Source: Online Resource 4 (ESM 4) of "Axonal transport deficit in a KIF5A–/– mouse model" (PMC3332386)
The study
Mutations in KIF5A, a neuronal microtubule motor protein, cause a hereditary spastic paraplegia (SPG10). The authors culture primary motor and sensory neurons from KIF5A+/+, KIF5A+/– and KIF5A–/– mouse embryos (E12.5) and compare survival, process outgrowth and mitochondrial transport.

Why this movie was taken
It is one of three movies (Online Resources 4, 5 and 6) of mitochondrial movements in living motor neurons from lumbar spinal cord, stained after 4 days in culture. The caption does not give the genotype; from the file order this may be KIF5A+/+, but that is unsure. Mitochondria were labelled with MitoTracker Red (CM-H2XRos) and MitoTracker Green FM; the movie is a single greyscale panel, and which dye is shown is not stated. Widefield fluorescence at 37°C and 5% CO2. The methods give one image every 15 s, with tracking over 30 min; no clock is printed, and how the file's frames map to real time is unsure. Scale bar 10 µm.

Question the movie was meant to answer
Do mitochondria move along the axon of this motor neuron, in which directions and how fast, for comparison between genotypes?

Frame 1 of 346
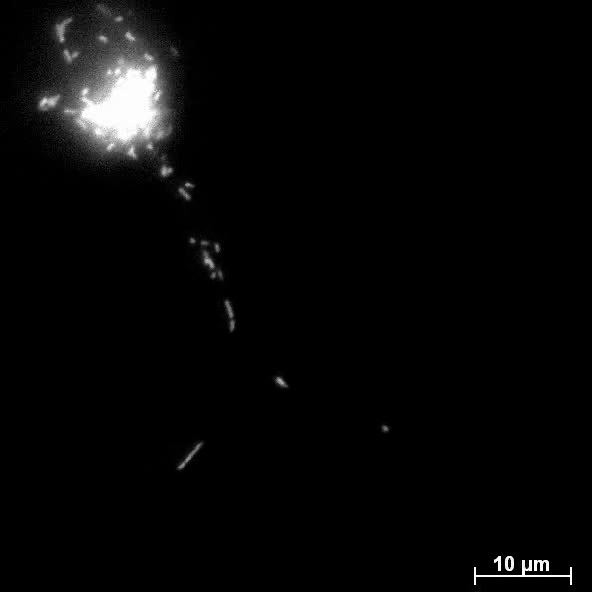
This cultured motor neuron makes much of its ATP in mitochondria, which crowd the cell body so densely that the MitoTracker signal saturates there. From the soma they must be carried into a long, thin process. In axons generally, microtubules point their plus ends outward, so kinesins haul mitochondria toward the tip and dynein brings them back. Kinesin-1, the family that includes KIF5A, is the main outward motor, coupled through Miro and TRAK adaptors, while anchors hold many mitochondria still where ATP and calcium buffering are needed. The experiment asks how much of this traffic runs, in which directions and how fast; the genotype here is not stated.

The neuron has already supplied one process, probably the axon. Its membrane is unlabelled, so its path is inferred from a file of separate mitochondria leaving the soma. They are closely grouped within about 20 µm of the soma, then thin out to single organelles farther along. Most are short rods or dots, aligned with the process where it narrows, as expected for cargo on bundled microtubules. One straight rod nearly 4 µm long lies off this line, probably in a branch or another neurite. A single frame cannot separate moving mitochondria from docked ones, nor reveal direction.

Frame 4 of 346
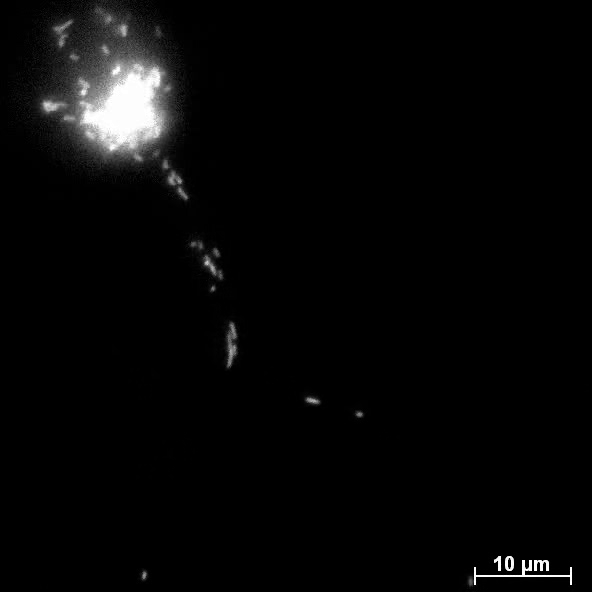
This motor neuron carries mitochondria both ways in the same processes, consistent with outward kinesin and inward dynein motors both at work. The long rod has run about 12 µm toward the soma in two steps of about 5 and 7 µm, turning with its path to join the main file. That settles the earlier doubt: it was in a branch continuous with this process. As it arrives, the two shorter rods that were end to end have each shifted 2 to 3 µm outward, so the opposing cargoes now lie side by side, probably on separate microtubules.

In the other branch, one mitochondrion advances nearly 4 µm outward while a distal dot, still at first, then moves about 3 µm inward. A further small mitochondrion comes into view far out on the long rod's branch and shifts about 3 µm outward. If each new image is 15 s after the last, the long rod averages roughly 0.4 µm/s, typical of motor-driven transport and far too directed for diffusion. Closer to the soma, most mitochondria only shift locally, perhaps docked. With genotype unknown, this traffic cannot yet be attributed to KIF5A.

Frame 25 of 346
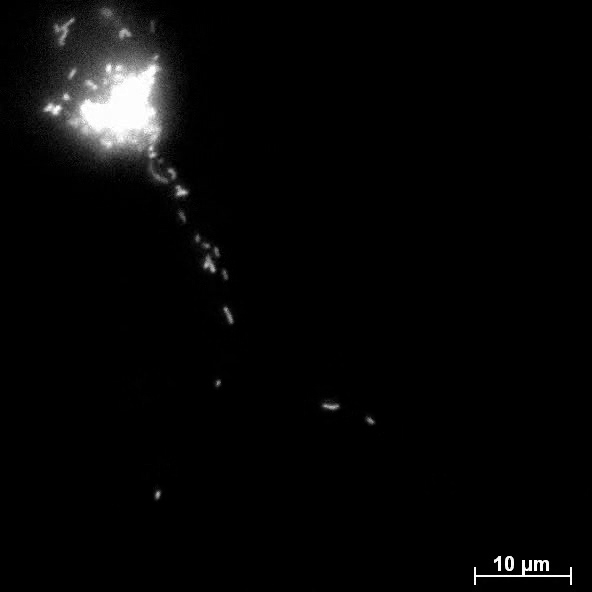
The neuron continues two-way traffic, but inward delivery now dominates, probably driven by dynein. The long mitochondrion passes the docked mid-process cluster and the group nearest the soma, ending bent at the soma's edge. If it is the same organelle, as its length suggests, it has travelled about 19 µm. About 13 µm of that falls between two successive images, nearly 0.9 µm/s if they are 15 s apart. Passing without visible capture suggests that transport and docking are set organelle by organelle.

In one branch, a distal mitochondrion probably runs nearly 20 µm inward, slowing near the rod. That rod shifts about 2 µm outward, then stalls; a smaller mitochondrion ends up beside it and is no longer separate, which could be overlap, fusion or departure. In the other branch, a mitochondrion advances about 10 µm inward, then probably turns back by nearly 3 µm, while a smaller one from just beyond the cluster probably enters that branch, about 5 µm outward. Their sizes favour this reading, though exchanged identities cannot be excluded.

All mitochondria hold still together between jumps because the file repeats each image, so motion is best timed per image, not per frame.

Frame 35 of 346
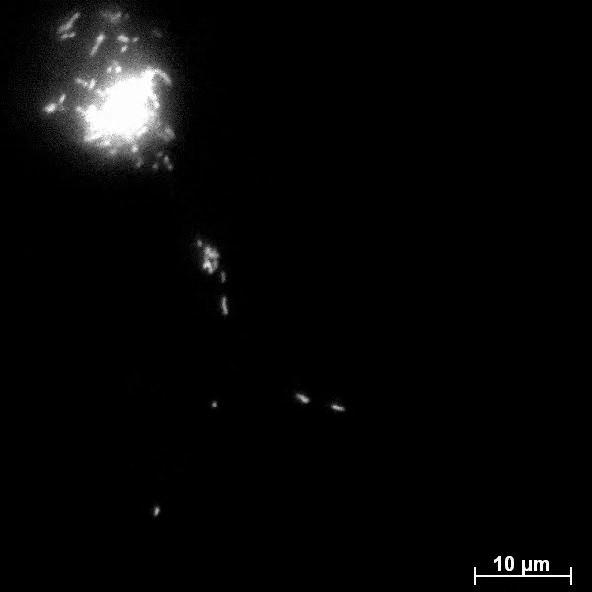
The neuron is emptying the start of its process of mitochondria by moving them both ways. The two mitochondria just beyond the soma line up and step outward about 1 µm, then probably join the mid-process cluster, which ends denser. Meanwhile the long curved mitochondrion leaves its place at the soma's edge and probably enters the cell body. Roughly 8 µm of process is left without visible organelles, so the group nearest the soma was only paused, not stably anchored. The mid-process cluster persists and gathers cargo, perhaps through local docking.

In one branch, two dots advance about 2 µm outward, at different times, suggesting independent motors. In the other, a small mitochondrion runs about 4 µm inward onto the rod, forming one brighter spot. Two separate again, one now 3 µm farther inward. This fits passing, a nudge or brief fusion; exchanged identities cannot be excluded.

Each image is again held before everything jumps together, so pauses shorter than one image interval cannot be seen.

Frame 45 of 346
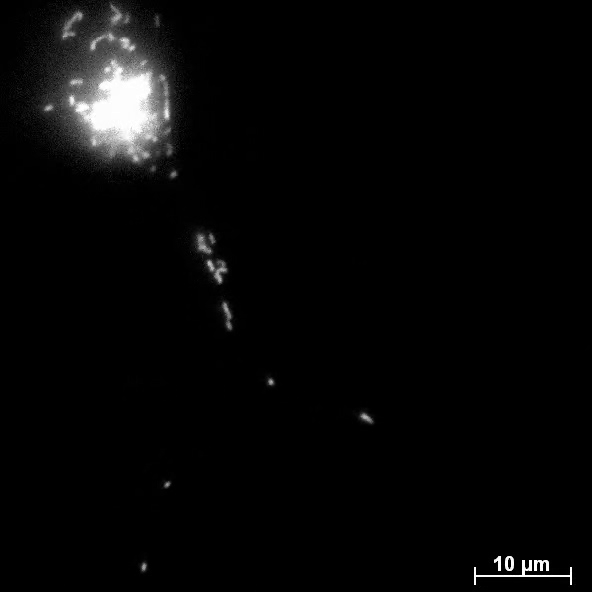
The neuron now sends mitochondria outward down one branch, while its other branch carries them both ways. In the first, both dots move outward: the nearer covers about 10 µm in two near-equal steps, the distal one about 5 µm and then barely 1 µm. That suggests a steady kinesin run beside a stalling one. KIF5A could drive these, but so could its relatives KIF5B and KIF5C.

In the other branch, the outer rod advances about 3 µm outward. Its inner neighbour is replaced by two dots that then shift inward, one probably reaching the rod beyond the cluster. Fission or separation of overlapping organelles would explain this, though one dot could instead have come from the cluster.

At the soma's exit a short rod appears; afterward only a dot remains, while the cluster gains an upper group, possibly resupplied. The cluster also loosens into two, so its mitochondria are reshuffling, less firmly docked than I proposed. If each jump spans 15 s, the steadier outward run is about 0.3 µm/s.

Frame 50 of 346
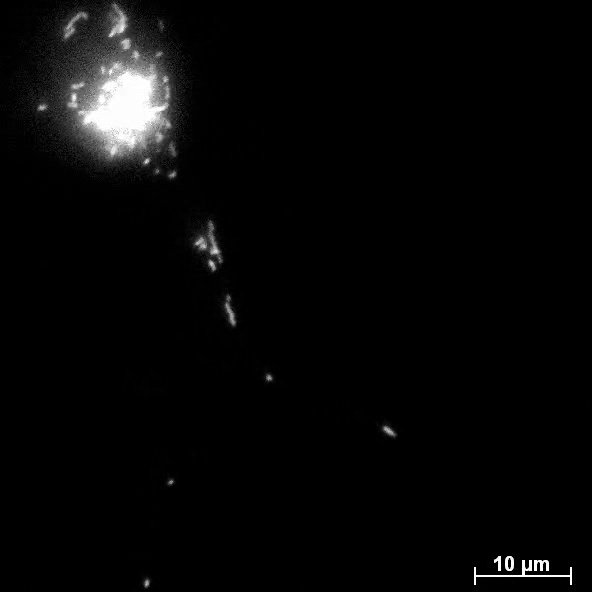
The neuron's mitochondria switch between running and pausing one by one. In the branch where both dots were heading outward, the nearer one has stopped, slipping back about 0.4 µm, while the distal one that had nearly stalled resumes outward by about 1.7 µm. My contrast of a steady run with a stalling one was therefore temporary. In the other branch, the outer rod advances another 2.8 µm outward while the dot behind it barely shifts. Motors and brakes are probably regulated on each organelle, for instance through Miro/TRAK or syntaphilin.

In the cluster, the two groups reconverge around a roughly 4 µm filament, by fusion or end-to-end alignment. The small dot at the outer end of the next rod is replaced by one at its inner end; it may have slipped past, or a cluster mitochondrion may have arrived. The dot at the soma's exit stays put, so no resupply is visible.

Everything shifts in one jump and then holds; if that spans 15 s, the outer rod averaged about 0.19 µm/s.

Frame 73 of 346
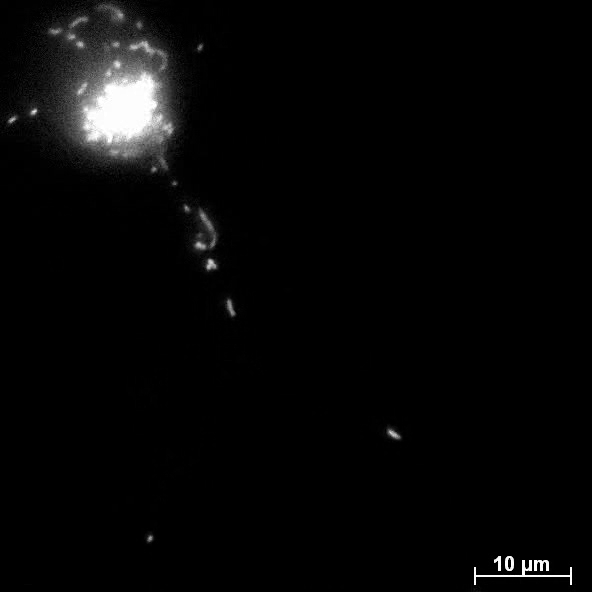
The neuron is now resupplying its process from the soma while opposing cargoes pass each other in one branch. A small mitochondrion leaves the soma's exit and advances in steps to the cluster, then slips back about 1 µm, and another follows it. I saw no resupply before; now it is visible, probably kinesin-driven.

In the first branch, the distal dot disappears past the field edge, probably still running outward. The nearer one first hesitates, then runs about 6 µm outward. In the other branch, the outer rod almost stops. The dot behind it moves about 3 µm inward, while a small, dim mitochondrion from just inside the parked rod probably runs 8 to 9 µm outward past it in the same step. The inward dot then vanishes as an extra dot appears at the cluster's outer end, so it too probably ran past the parked rod. The outward one stops, dims and is lost, perhaps out of focus.

The cluster's filament shortens to a clump, then extends toward the soma as a curve of about 4.5 µm. This fits fusion, or a motor pulling one end while the other is held. Beside the soma, one spot resolves into two mitochondria 2.4 µm apart, by fission or separation.

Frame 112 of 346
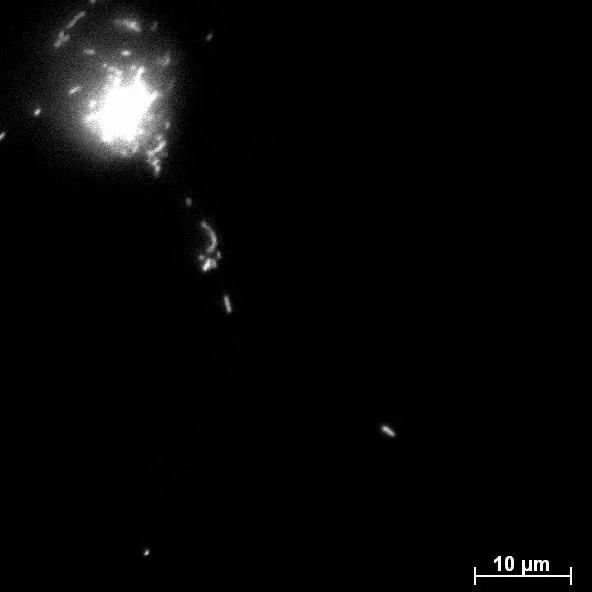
The neuron keeps feeding its process one mitochondrion at a time, but onward transport has nearly stopped and much of the activity is reshuffling at the hubs. One of the two mitochondria advancing before reaches the cluster. The follower pauses, then probably backs about 2 µm toward the soma. Twice more a dot appears in the gap, and the first is soon gone, into the cluster or back. Meanwhile several mitochondria gather at the soma's exit, probably a pool of future outward cargo.

In the cluster, the inner clump moves outward to join the outer one. The long curve straightens and shortens to a rod with separate dots, then is curved again, consistent with fission and refusion or with overlap coming and going.

In one branch the dot runs about 2 µm outward, slips back about 1 µm, then stalls, suggesting opposing motors on one organelle. The other branch's outer rod and the rod beyond the cluster stay nearly still, as if docked. Across the soma, a mitochondrion probably in another neurite steps about 1.5 µm outward while its neighbour stays.

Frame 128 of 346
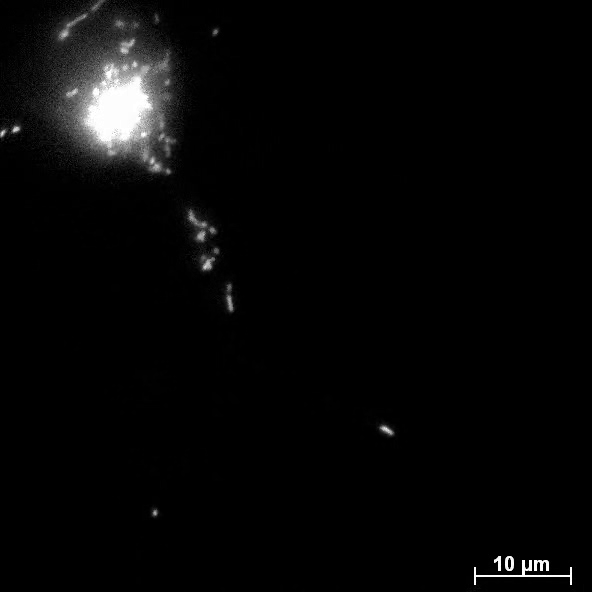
The neuron restarts long-range transport after the lull, so the stalled mitochondria were only paused. In the branch where the dot had stalled after running outward, it creeps about 0.5 µm inward, then jumps about 3.6 µm toward the soma. This probably reflects a switch from kinesin to dynein on one organelle. If that jump spans 15 s, it moves at about 0.24 µm/s. By contrast, the outer rod of the other branch still looks docked.

Across the soma, the mitochondrion in the other neurite moves away from the soma in three steps of about 1 µm, nearing a neighbour that stays put.

In the main process, two small mitochondria sit in the gap, then vanish as the long curve gains a soma-ward end, consistent with docking or fusion. The curve then breaks into a bent rod and dots, and the cluster separates into two groups, by fission or loss of overlap. A dot appears at the inner end of the next rod, probably sent out about 2–3 µm from the cluster.

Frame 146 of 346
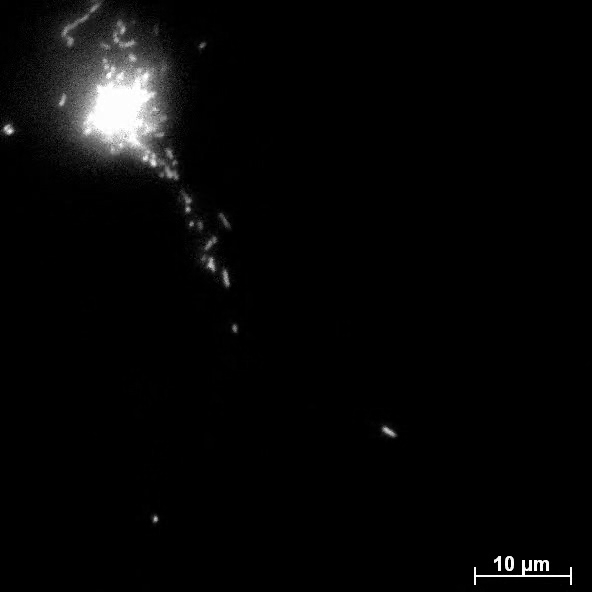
The neuron is filling the start of its main process with mitochondria again, this time by moving them from both sides. Several leave the soma's exit, while the long curve breaks into a forked group that probably shifts 2 to 4 µm toward the soma. Paired rods later give way to a loose chain that nearly closes the gap, consistent with fission or overlapping organelles separating. One rod ends up beside the main file, so the process is probably wide here or has a side path.

Farther out, the dot at the inner end of the next rod apparently slips past it and runs outward. It slows, then jumps about 3.6 µm back, suggesting kinesin-to-dynein switching. The rod itself shifts about 2.5 µm inward in steps, so it was paused, not stably docked as I proposed.

In the branches, one dot creeps only 0.7 µm outward, ending its inward run, while the outer rod stays put. Across the soma, the two neighbours become one clump, by fusion or overlap.

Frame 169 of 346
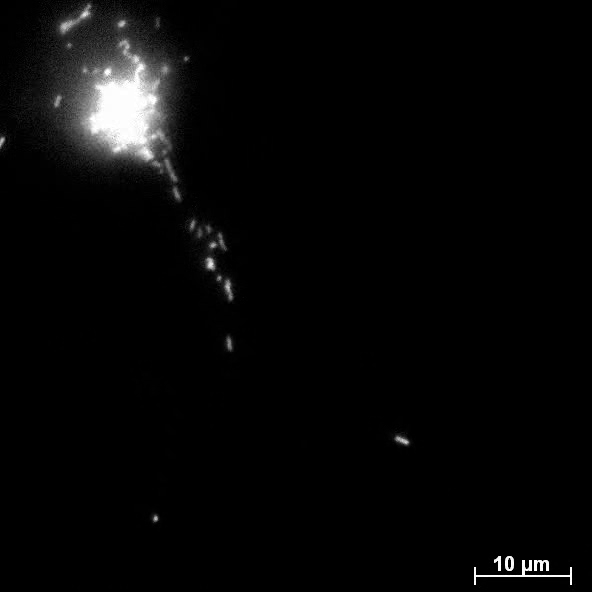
The neuron is sending mitochondria outward again, from the soma and along one branch. The chain that nearly filled the gap breaks up, but a short rod leaves the soma's exit, steps outward and probably joins the cluster; later another follows. At the exit, scattered dots give way to longer rods aligned with the process, by fusion or end-to-end packing on converging microtubules. The rod beside the main file also advances about 2 µm outward.

In one branch, the outer rod runs about 1.5 µm outward, then stops, so it was only paused, not docked as I thought. The other branch's dot stays put. Beyond the cluster, a dot travels inward until it touches the next rod; then a short rod appears about 4–5 µm farther out. The newcomer is longer than the dot, about 1.8 against 1.3 µm, so more likely another mitochondrion left the rod's position or the cluster, but the dot reversing after joining a partner cannot be excluded.

Across the soma, the merged pair stretches into a rod and moves away as one unit toward the field edge, favouring fusion or tethering over chance overlap.

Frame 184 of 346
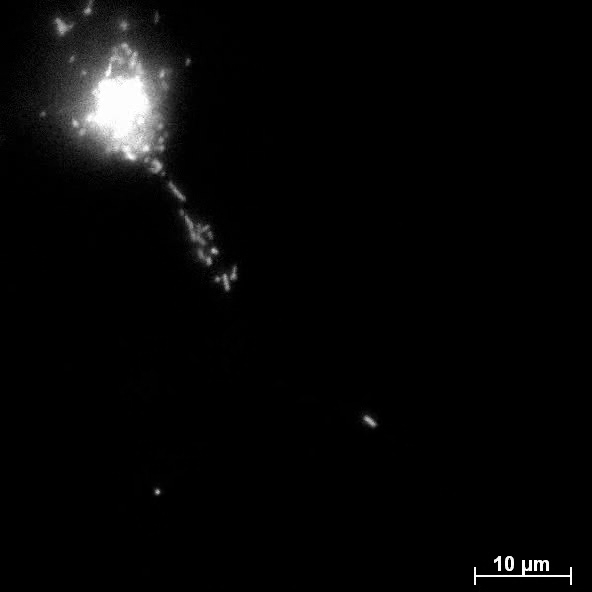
The neuron's long-range traffic has turned inward in both branches while the soma still sends mitochondria outward. In one branch, the outer rod advances about 1.8 µm in two steps, then reverses nearly 6 µm toward the soma. In the other, the dot wavers by about 1 µm each way before moving some 3 µm inward. Both organelles probably carry kinesin and dynein, with dynein prevailing late; similar timing could be chance.

The short rod beyond the cluster disappears as a second rod appears beside the next one, about 6 µm closer in, probably the same organelle arriving. Meanwhile, two rods leave the soma's exit: the leader runs about 3.5 µm and joins the cluster, the follower about 2.3 µm. The scattered cluster compacts around a longer filament, by fusion or close packing.

Above the soma, a long mitochondrion comes apart into two and stays apart, suggesting fission or loss of a tether. The merged pair near the field edge backs slightly toward the soma, then disappears.

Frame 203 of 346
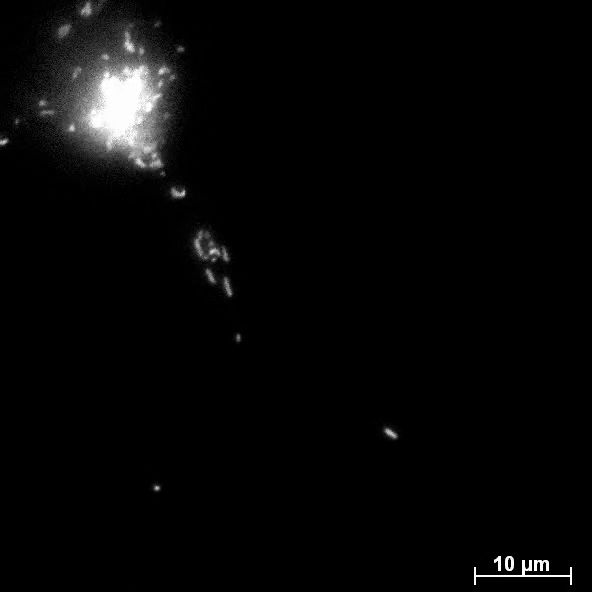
The neuron stops passing mitochondria smoothly from soma to cluster, and those near the soma curl and compact instead. The rod waiting in the gap lengthens and bends, then becomes a ring little more than 1 µm wide and finally a U, without advancing. The cluster's soma-ward filament withdraws into a similar, larger loop. Opposing motors, or motors pushing against an anchored end, could buckle them; in other cells, oxidative or light stress also produces ring-shaped mitochondria. Membrane potential cannot be judged here.

The outer part of the cluster loosens late into separate rods. One probably shifts about 2 µm inward as a dot appears about 5 µm farther out, either dispatched from here or arriving from beyond.

In one branch, the rod that had reversed runs about 1.8 µm outward, pauses, then adds 0.7 µm, so dynein's dominance was temporary. The other branch's dot barely moves. Above the soma, the separated pair spans about 4 µm as one long rod, then splits again: the separation was not lasting as I reported, fitting refusion or realignment.

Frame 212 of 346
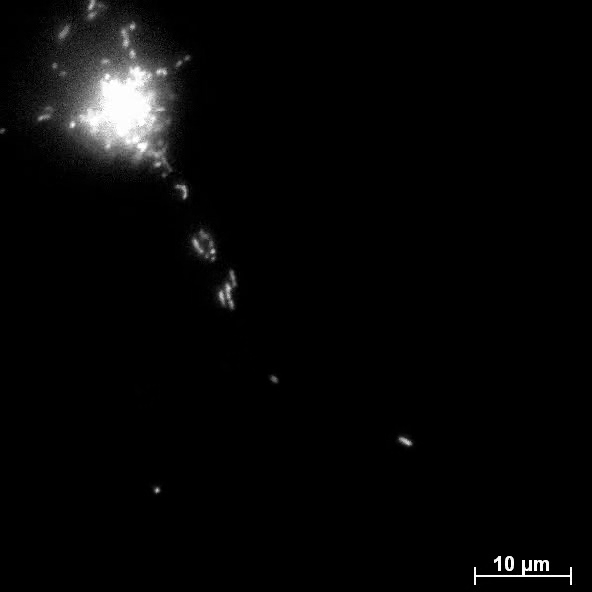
The neuron resumes outward delivery beyond the cluster, probably by kinesin. The dot past the cluster runs about 3 µm outward, then another 2.8 µm, entering the branch that holds the outer rod. This favours dispatch from the cluster over arrival from beyond, which I left open. Ahead of it, the rod adds about 1.6 µm and almost stops, while the other branch's dot barely moves. If the last jump spans 15 s, the running dot averages about 0.19 µm/s.

Rods leave the loop's side one after another: one advances about 2 µm to lie beside its neighbour, then the rod flanking the loop follows by about 2.4 µm. They regroup in parallel, as expected on bundled microtubules. The loop itself stays, so it seems held while its neighbours move.

Nearer the soma, the U partly opens into a hook and then bends the other way without advancing. Such reversible bending suits tugging or buckling better than fixed, stress-induced rings, though it cannot exclude stress.

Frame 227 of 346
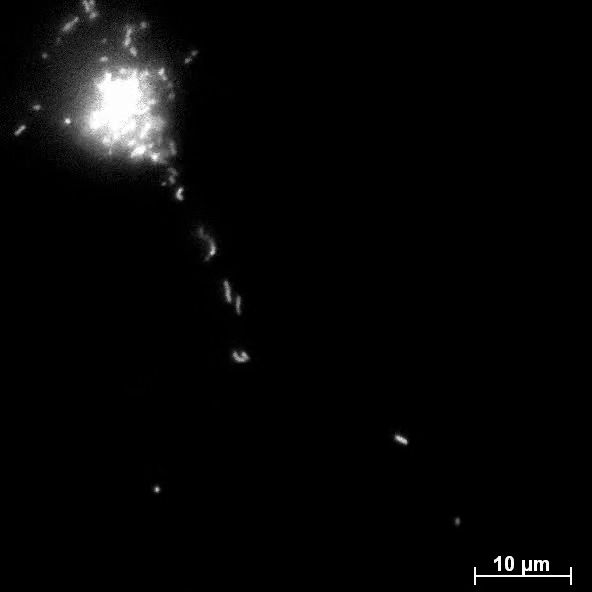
The neuron accelerates outward delivery: the dot that entered the branch runs about 4.8, 8 and then 12 µm in successive jumps, apparently passing the outer rod, which barely moves. If each jump spans 15 s, it speeds up from about 0.3 to 0.8 µm/s, within the range of kinesin-1 in other neurons. Rod and dot share a branch yet behave oppositely, so control lies on the organelle rather than the track. The other branch's dot stays parked.

The cluster also dispatches mitochondria. A short rod steps out about 2 and then 3 µm, a second catches up, and they end as a U, by end contact or fusion. A third follows by about 2 µm.

The loop comes apart: the rod along its side moves about 2 µm toward the soma, then probably reaches the hook near the exit, which briefly brightens, leaving an open arc. I was wrong to treat the loop as one held organelle; it was at least partly separate mitochondria. Above the soma, another mitochondrion curls into a ring and straightens again, favouring reversible bending over lasting damage.

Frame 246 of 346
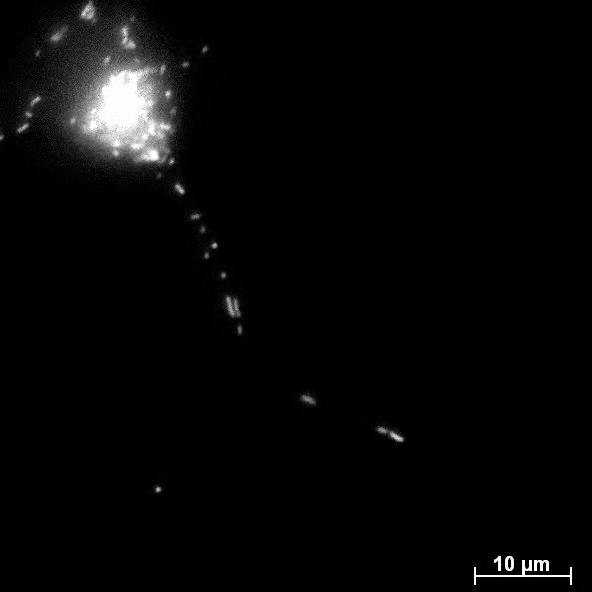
The neuron sends a convoy outward beyond the cluster, and its members travel independently. The U opens into a fork, then into two rods end to end that have moved about 5 µm outward together. Then they part: the leader runs about 5.5 and 4.6 µm, while its partner manages only about 2 and 1 µm. I had left fusion open for the U; this clean separation favours contact. Kinesin is probably fully engaged on the leader and braked on the follower. The leader pulls up end to end with the outer rod, which is still nearly stationary. The earlier running dot has left the field, probably outward.

Behind them, the remains of the loop condense into a clump and then become a string of small mitochondria, by fission or separation of overlapping organelles. One probably slips about 4.5 µm outward past the parallel rods, so parked mitochondria do not block the track. Nearer the soma, the hook straightens into a short rod but does not advance, and the other branch's dot remains parked.

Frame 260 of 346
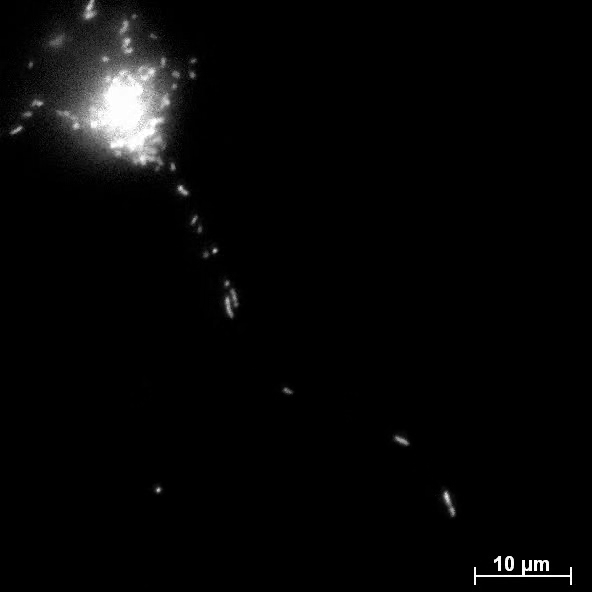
The neuron's convoy is now running outward as a whole: three separate loads beyond the cluster advance together, while the other branch's dot stays parked. The outer rod finally leaves its stop, travelling with the small mitochondrion that had pulled up behind it. The pair covers about 10 µm in three near-equal steps and rounds a bend without parting, so they are probably tethered, fused or pulled in tandem by kinesin. The smaller, dimmer one now seems to lead, so it may have slipped past and towed the rod.

The follower I thought was braked gains speed, moving about 1, 4 and 6 µm, up to roughly 0.4 µm/s if each jump spans 15 s. The dot released past the parallel rods adds about 8.5 µm, supporting dispatch from the cluster.

Nearer the soma, most mitochondria shift by 1 µm or less, so outward release is selective. Across the soma, short mitochondria appear late at the other neurite's base, perhaps newly exported, though a focus change could reveal them.

